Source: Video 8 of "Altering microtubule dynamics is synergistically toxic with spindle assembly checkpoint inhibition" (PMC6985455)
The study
The authors screen small molecules on human cell lines that are aneuploid or chromosomally unstable (CIN), follow up the Src kinase inhibitor SKI606 (bosutinib, compound #1407), and ask how it acts on dividing cells, including on their microtubules.

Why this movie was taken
It is one of eight movies, with and without SKI606, in four cell lines (RPE1, HCT116, HT29, SW620). This one shows SW620, a cancer cell line with a CIN phenotype, treated with SKI606 (0.5 µM according to the matching figure). The cell expresses EB3-GFP, which labels the growing plus-end tips of microtubules; the measurements were made in mitosis. Single greyscale panel, 16 frames, shown as maximum projections; the authors used individual z-stacks for the actual measurements, averaging 20 microtubules per cell in 20 cells per condition. Frame interval and scale are not stated, and no clock or scale bar is visible in the first and last frames. The matching untreated SW620 movie is Video 7.

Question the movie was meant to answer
How do the EB3-GFP-labelled microtubule plus ends move in a mitotic SW620 cell treated with SKI606, and at what rate do they grow?

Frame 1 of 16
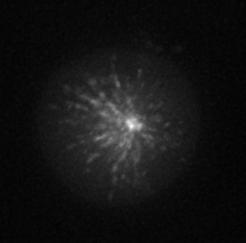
This SW620 cell is in mitosis, with its microtubules radiating from a single focus. γ-Tubulin complexes at the centrosomes nucleate the microtubules, whose plus ends grow outward by adding GTP-tubulin. EB3 binds the newly added, stabilising lattice and leaves as it matures, so each EB3-GFP comet marks a tip that is growing; pausing or shrinking ends are largely invisible.

Short streaks point outward around the bright centre, some nearly reaching the edge of the faint, round cytoplasm, as expected of a rounded mitotic cell. The centre is bright probably because many young plus ends crowd there, along with EB3 associated with the centrosome. It has two adjoining lobes, which may be centrosomes that have not separated. The array is probably monopolar rather than a spindle seen end-on: the untreated SW620 cell in Video 7 has the same plan, with two bright lobes side by side at one centre. SKI606 therefore need not be its cause. Comparable assays hold cells in prometaphase with the Eg5 inhibitor dimethylenastron so that all are measured in one phase [PMC12373720], although none is mentioned here.

In other work, abnormally fast mitotic plus-end growth in CIN cancer cells leads to lagging chromosomes [PMC7808936]. The experiment asks whether SKI606 alters that growth. This frame shows an assembling array under the drug; speed requires following comets over time.

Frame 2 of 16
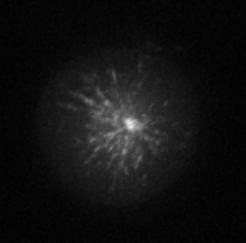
Microtubules keep growing outward from the focus, and many growing tips survive from one frame to the next. Taken together, the comets match best when the earlier set is moved outward along its radii by about 6% of the cell's radius, and match much less well if left in place. That is the signature of plus ends adding tubulin. On sparse tracks, one streak near the cell's top and another on the upper-left side can be seen farther out along the same radii. The focus stays nearly in place, so this is tip growth rather than the whole array drifting. In the crowded lower sector single comets still cannot be paired with confidence; some have probably appeared at new or rescued ends, and others vanished as EB3 left pausing or shrinking ends or as they grew out of the imaged volume.

The focus's second lobe has faded into a dim shoulder, so it may have been a cluster of young comets, but the focus is still elongated and could hold two adjoining centrosomes. Growth clearly continues under SKI606, but without a frame interval or scale its absolute rate cannot be read here.

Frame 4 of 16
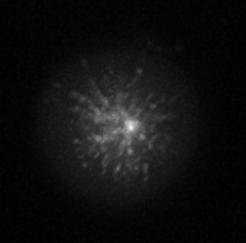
Microtubules keep elongating outward from the focus under SKI606, and one plus end can now be followed tentatively through this interval. A bright EB3 comet below the focus moves outward along nearly the same radius in two similar steps, each roughly a ninth of the cell's radius. If this is one microtubule, it added tubulin at a fairly steady rate without pausing. Elsewhere comets are too crowded to pair one by one, but as a set they move outward by about 6% of the cell's radius per frame, so this comet is among the faster ones in projection.

The array as a whole does not expand: most growing tips still lie well inside the cell edge, with only scattered ones farther out. New growth near the focus is probably balanced by catastrophes, when tips lose their GTP cap and EB3, as in other mitotic cells, where frequent catastrophe keeps microtubules short. Some comets now look round rather than streaked, perhaps because those microtubules grow obliquely through the projected volume, which would make their speed look too low.

The focus remains single and nearly stationary, as in a monopolar array.

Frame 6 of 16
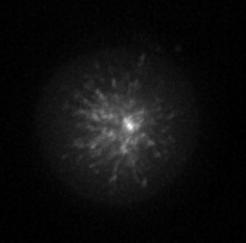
One plus end can now be followed over several frames, and it shows sustained growth that shortens near the periphery under SKI606. The bright comet below the focus takes one more long step and then one less than half as long, ending well ahead of the crowd. That tip may have slowed as it neared the cortex or turned obliquely, which projection cannot distinguish. A second comet beside it also moves outward.

An EB3 comet above the focus advances outward in two steps, each a little under a tenth of the cell's radius, and nears the cell edge. Its microtubule probably kept adding tubulin without pausing.

Faint lines trail from the two lower comets toward the focus, perhaps weak EB3 binding along older lattice or following tips sharing a bundle. Shorter streaks beside the focus suggest that nucleation continues as older tips leave.

Most comets remain in the inner array, so long-lived growth is confined to a minority here. The focus stays single and in place, supporting tip growth rather than array drift.

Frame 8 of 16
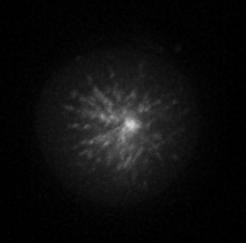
The longest-growing microtubules in this cell now stop growing, and the array shifts back toward short, young ones. The leading EB3 comet above the focus is gone one frame after nearing the cell edge. Of the two opposite, one disappears and the other dims with almost no further advance. These plus ends probably paused or underwent catastrophe near the cortex, shedding EB3 with their stabilising cap, although growth out of the imaged volume would look similar. The faint lines behind them fade too, so they were not a lasting bundle.

Other tips replace them. Above the focus, one comet can be tentatively followed outward, its second step shorter than its first, while a neighbour advances only about a twentieth of the cell's radius per frame. Apparent growth rates therefore vary within one cell, through real differences or oblique growth, which is why many microtubules are averaged. Fresh streaks surround the single, stationary focus, so nucleation and growth probably continue under SKI606.

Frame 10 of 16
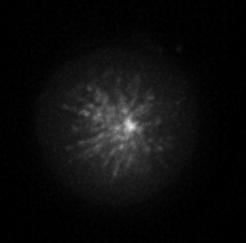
The array keeps its middle zone stocked with growing tips, so the loss of the longest ones was turnover rather than the onset of a general arrest. About as many comets lie midway to the cell edge as before, while the outer zone is not clearly repopulated. Above the focus, a comet can be tentatively followed outward in two steps, each somewhat under a tenth of the cell's radius, similar to the earlier tracks. As a set, the comets still move outward by about a twentieth of the cell's radius per frame, so growth under SKI606 is continuing.

On the opposite side, a streak advances and then a comet sits at nearly the same radius one frame later. A paused tip would be expected to lose EB3, so this is more likely a second microtubule arriving along a similar path, which shows how easily a track can be mismatched.

The focus holds its place but becomes star-shaped as streaks extend from it, probably young plus ends leaving γ-tubulin sites. It shows no sign of splitting into two poles.

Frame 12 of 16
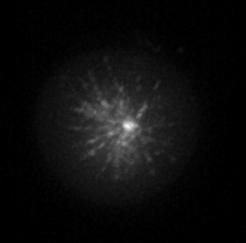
Plus ends keep growing under SKI606, and one microtubule on the upper-right side gives a tentative outward track. Its EB3 signal moves along one radius in two similar steps, each a little under a tenth of the cell's radius, much like the earlier tracks. In the middle of the track the signal is split into two beads, so the match is not certain. The comet now lies alone, well ahead of its neighbours, with little signal behind it, as expected if EB3 leaves the lattice as its tubulin hydrolyses GTP.

The comets as a set now move outward slightly less, between 4% and 5% of the cell's radius per frame, so this isolated tip is faster in projection than most. Closer to the focus, a second streak on nearly the same bearing brightens and lengthens, but its brightest bead does not advance. Its beaded form suggests two or more tips following a shared path, so it is a poor measure of growth rate.

The focus has lost its star shape, probably because young comets beside it keep changing. It stays in place, with no convincing pole separation.

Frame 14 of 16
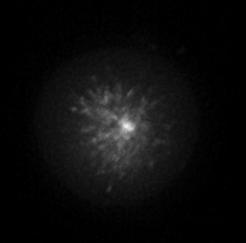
Growing tips thin out near the cell edge, and those that remain visible advance less per frame than at the start. The comets as a set now move outward by about 4% of the cell's radius per frame, against about 6% in the first frames, and far fewer lie in the outer part of the cell. Plus-end growth may have slowed, for example through imaging stress or falling tubulin supply, or the surviving comets may grow more obliquely. Fading EB3-GFP could hide faint outer tips, but would not by itself shorten their steps.

One plus end still gives a good outward track under SKI606. Its EB3 comet starts at the lower fringe of the crowd and takes two similar steps along nearly one radius, each a little under a tenth of the cell's radius, ending alone near the cell edge. Fast growth is therefore still possible.

Other tips stop: the lone upper-right comet dims and is lost, and two streaks on the lower-left side advance about one step before they too disappear. Catastrophe or pausing with loss of EB3 is likely, although growth out of the imaged volume remains possible. A comet at the array's left margin advances only about half as fast or less.

The focus remains single and in place, flanked by diffuse signal, probably from unresolved young plus ends.

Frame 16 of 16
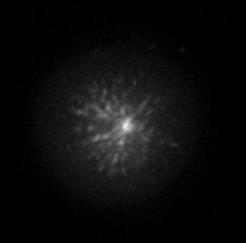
The array ends with its radial plan intact but with less reach: individual microtubules grow and are lost around one focus, while few growing tips now lie far out. The lower comet advances once more, by a little under a tenth of the cell's radius as before, then disappears close to the cell edge. Catastrophe or pausing at the cortex is likely, though its tip may have left the imaged volume.

Other plus ends keep growing. On the lower-left side, a comet tentatively takes a similar outward step with a second one behind it, and faint signal links both to the focus, so they probably follow a shared path. Comets above and to the right of the focus move outward more slowly in projection.

Across the movie, a few isolated tips cover close to a tenth of the cell's radius per frame, but they are the fast end of the range. The comets as a set advance about 6% of the radius per frame at first and about 4% at the end, a slowing seen in projection. Microtubule assembly therefore persists under SKI606, but absolute speed needs time and scale. The focus never splits into two separated poles, as expected of a monopolar array, and has shifted slightly toward the cell centre.

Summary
This mitotic SW620 cell keeps a radial microtubule array by constant turnover under SKI606. Centrosomes probably nucleate microtubules at the bright focus; plus ends grow outward by adding GTP-tubulin, and EB3-GFP marks them only while they grow. No clock is shown, so times are frame numbers.

From frame 1, comets radiate from one focus, and many can be recognised one frame later, displaced outward along their radii. A few long-lived tips approach the cell edge by frame 6 and are lost or dim by frame 8, probably through pausing or catastrophe, though they may have left the imaged volume. The middle zone stays stocked with comets throughout, but the outer zone thins, so that by frames 14 to 16 fewer than half as many lie far out as in frames 1 to 3. Part of that loss may be fading of the EB3-GFP signal.

The focus never splits into separated poles. The untreated cell in Video 7 has the same single-centred plan, so the array is probably monopolar and not caused by SKI606. Such arrays are made on purpose with an Eg5 inhibitor in comparable assays [PMC12373720], but the background does not mention one.

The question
The movie answers this partly. Plus ends move outward along nearly straight radii and then lose EB3 as others replace them. The comets as a set advance about 6% of the cell's radius per frame early in the movie and about 4% late. The clearest isolated comets are faster, usually 7 to 11% per frame, and one of them takes a much shorter step as it nears the periphery (frames 2 to 6). The decline is strongest away from the focus and weak close to it; it could be slower growth or more oblique growth.

The absolute rate cannot be read without a frame interval and scale, and projection underestimates oblique growth. Measured the same way, comets in Video 7 hold at about 6% of the cell's radius per frame throughout. The treated cell is therefore slower than the untreated one late in the movie, but one cell of each, with unknown frame intervals, cannot show a drug effect; that needs the 20-cell measurements.

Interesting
1. The typical comet advance falls by about a third during the movie in this treated cell and not in the untreated one. SKI606, light damage or a change in how the array is tilted could cause it. I am fairly sure of the fall in projection, not of its cause. Tracking in three dimensions, with repeated treated and untreated cells at equal exposure, would separate these.

2. Growing tips are about twice as dense on the side with more cytoplasm, left of the focus, even at equal distances from it (throughout, 30 to 60% of the way out or more), but not right beside the focus. Chromosomes there could promote local assembly, or the focus could be tilted within the volume. The asymmetry is clear; its cause is a guess. The off-centre focus also moves toward the cell centre, by only about 4% of the cell's radius once the cell's own drift is removed, which cortical pulling or microtubule pushing could explain. Imaging DNA, a membrane marker and full z-stacks would help.

3. Comets sometimes follow one another along a shared path (upper right in frame 12, lower left in frame 16). This could reflect bundling or branching nucleation by augmin. Confidence is low because projection can superimpose tips. Faster imaging with labelled tubulin, and augmin depletion, would separate these.

